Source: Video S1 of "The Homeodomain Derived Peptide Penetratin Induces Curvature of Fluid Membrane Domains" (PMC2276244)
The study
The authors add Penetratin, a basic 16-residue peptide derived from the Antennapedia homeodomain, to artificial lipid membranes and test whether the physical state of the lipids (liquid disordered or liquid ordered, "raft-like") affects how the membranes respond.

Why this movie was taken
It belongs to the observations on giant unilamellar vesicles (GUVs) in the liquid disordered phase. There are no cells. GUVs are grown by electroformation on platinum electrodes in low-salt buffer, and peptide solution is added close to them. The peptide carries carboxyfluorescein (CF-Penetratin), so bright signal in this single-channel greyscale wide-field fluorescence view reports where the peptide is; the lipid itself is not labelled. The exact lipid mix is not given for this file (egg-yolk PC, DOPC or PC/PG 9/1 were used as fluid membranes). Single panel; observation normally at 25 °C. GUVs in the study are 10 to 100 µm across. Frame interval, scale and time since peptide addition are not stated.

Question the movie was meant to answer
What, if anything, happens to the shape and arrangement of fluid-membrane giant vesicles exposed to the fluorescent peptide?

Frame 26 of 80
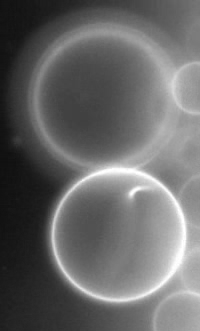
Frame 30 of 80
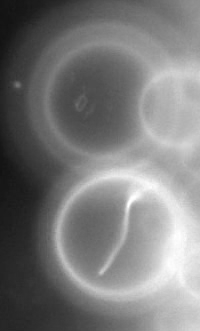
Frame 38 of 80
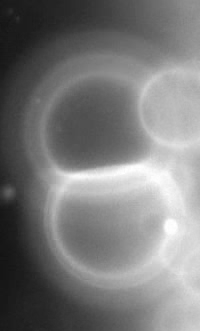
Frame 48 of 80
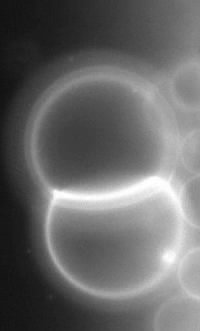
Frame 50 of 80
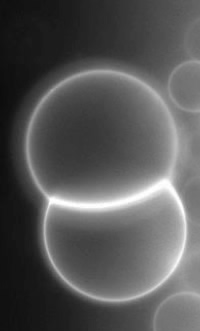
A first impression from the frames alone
Abrupt adhesion coincides with loss of the long inward tubule. Seen: the tubule is sharp in the lower vesicle at frame 37. At frame 38, at a similar depth, it is absent, and a broad bright partition has replaced two round outlines. It does not return through the later focus changes or the steady views from frame 64 to 80. Known: adhesion at fixed volume demands membrane area and raises tension, and tension can draw in tubes. Inference: the two peptide-associated states may compete for the same spare membrane, so a vesicle could switch from storing area in an inward tube to spending it on a contact. The order is hidden between two frames: adhesion may have pulled the tube in, or tube collapse may have released the area that allowed adhesion.

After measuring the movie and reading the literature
One vesicle pair loses inner tubes upon sticking
In the one event recorded, two peptide-coated giant lipid vesicles stick together across a broad bright wall, and by the next recorded frame the long tube inside one and the small loops inside the other are gone; whether sticking removed them is untested.

Penetratin does two things to fluid giant vesicles: it draws membrane inward as tubes, and it bridges neighbours so that they stick. The source paper cites this movie for both. The finding is that one may end when the other begins. The tests that would show cause, namely the order of events and repeated adhesion events, cannot be run: there is one event, and it falls between two frames an unknown time apart, where the frame-to-frame correlation dips.

The observation itself holds. A tube about 100 px long is in the lower vesicle up to frame 37 and undetectable by the same filter at 38-47. A stationary neighbour keeps its place, size and sharpness, so focus did not change. The two round outlines have become one bright wall. Small loops in the upper vesicle vanish at the same step, so 2 of 2 partners lose internal membrane. After frame 47 the tube's plane is not revisited, and out-of-focus haze cannot settle whether it stays away.

The interpretation stays open. The lower vesicle's cap radius grows from 65.3 to about 70.5 px while the upper barely changes. A symmetric model gives about 11% more lower-vesicle membrane, with an error range of 5-18%. The tube, 5-6 px wide in the image, would hold about 4% if its radius is 2.5 px and its length 130 px. The trade of one tube for one contact thus looks too small, but the error range nearly reaches it. Retraction by tension is the reading I prefer.

Three results count against it. Movie S2's vesicle keeps its tubes for 74 frames with a flattened, bright side against a neighbour. The upper vesicle gains no measurable area. And a bright blob appears on the lower vesicle at frame 38, which could be the collapsed tube or unrelated debris; it is clipped, so its content cannot be compared with the tube's.

Fig 2 shows tubes and adhesion in separate vesicles, and Fig 4 shows flat bridged contacts in much smaller vesicles. Tension-driven retraction of inward tubes is known, as is competition between tubes and an adhesive interface. The group's earlier paper lists both penetratin effects and suggests bridging stabilises tubes. What remains new is one coincidence in one pair. Confocal stacks with a lipid dye through many adhesion events would decide.

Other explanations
A) The tube collapsed or rolled into the bright blob; about 25%, and may overlap with the best explanation (still linked to adhesion). For: new at frame 38, in the tube's plane, on the lower vesicle. Against: no intermediate frame; it could be passing debris; its signal, 5,100-8,300 counts, is clipped while the tube has about 22,000, so the match is undecided.
B) Tube loss came first and permitted contact; about 10%. For: order hidden. Against: loops in the other vesicle go in the same step; tube area probably too small.
C) Independent causes in an unrecorded interval (flow, peptide addition, cut); about 20%. For: correlation drop, unknown interval. Against: the neighbour does not move.
D) Tube intact but unseen; about 8%. For: far cap unsampled, haze test inconclusive. Against: ten frames in its own plane.
E) Focus or display artefact: not supported, by the neighbour control.

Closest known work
Nearest: PMC8564416 (opened, passages): inward nanotubes retract into the outer membrane of vesicles under micropipette tension, with 20-25% apparent area rise. Same: inward tubes as tension-recruited reservoir. Differs: pipette, no peptide.
PMC11187966 (opened, passages): light-made spare area goes to a condensate-membrane interface or to nanotubes; interface estimated to be favoured, but tubes also form during and after engulfment. Differs: condensate, photolipid.
PMC1790702 (opened, passages): same group; penetratin makes tubes in GUVs and makes touching GUVs adhere (Video S3), scored separately; no tube loss on adhesion in passages read, and it suggests bridging stabilises tubes, which runs against this reading.
PMC6081385 (abstract opening only): inward nanotubes in deflated electroformed GUVs.
PMC2717526 (group's follow-up): not openly readable, so not excluded.
Left as new: one event in which tube and loop loss coincide with adhesion in the presence of a cell-penetrating peptide.

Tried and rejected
Focus change as cause: not supported. Post-48 ridge hits as a tube: they are the contact. Haze search for a hidden tube at equatorial planes: inconclusive, values overlap. Tube as the full area source: disfavoured by central values only. Blob against tube by intensity: inconclusive, clipped. First S2 curvature fit (radius 604 px, free arc failed) replaced by 269-335 vs 115-119 px. Literature search for tube loss on adhesion with such peptides: nothing direct.

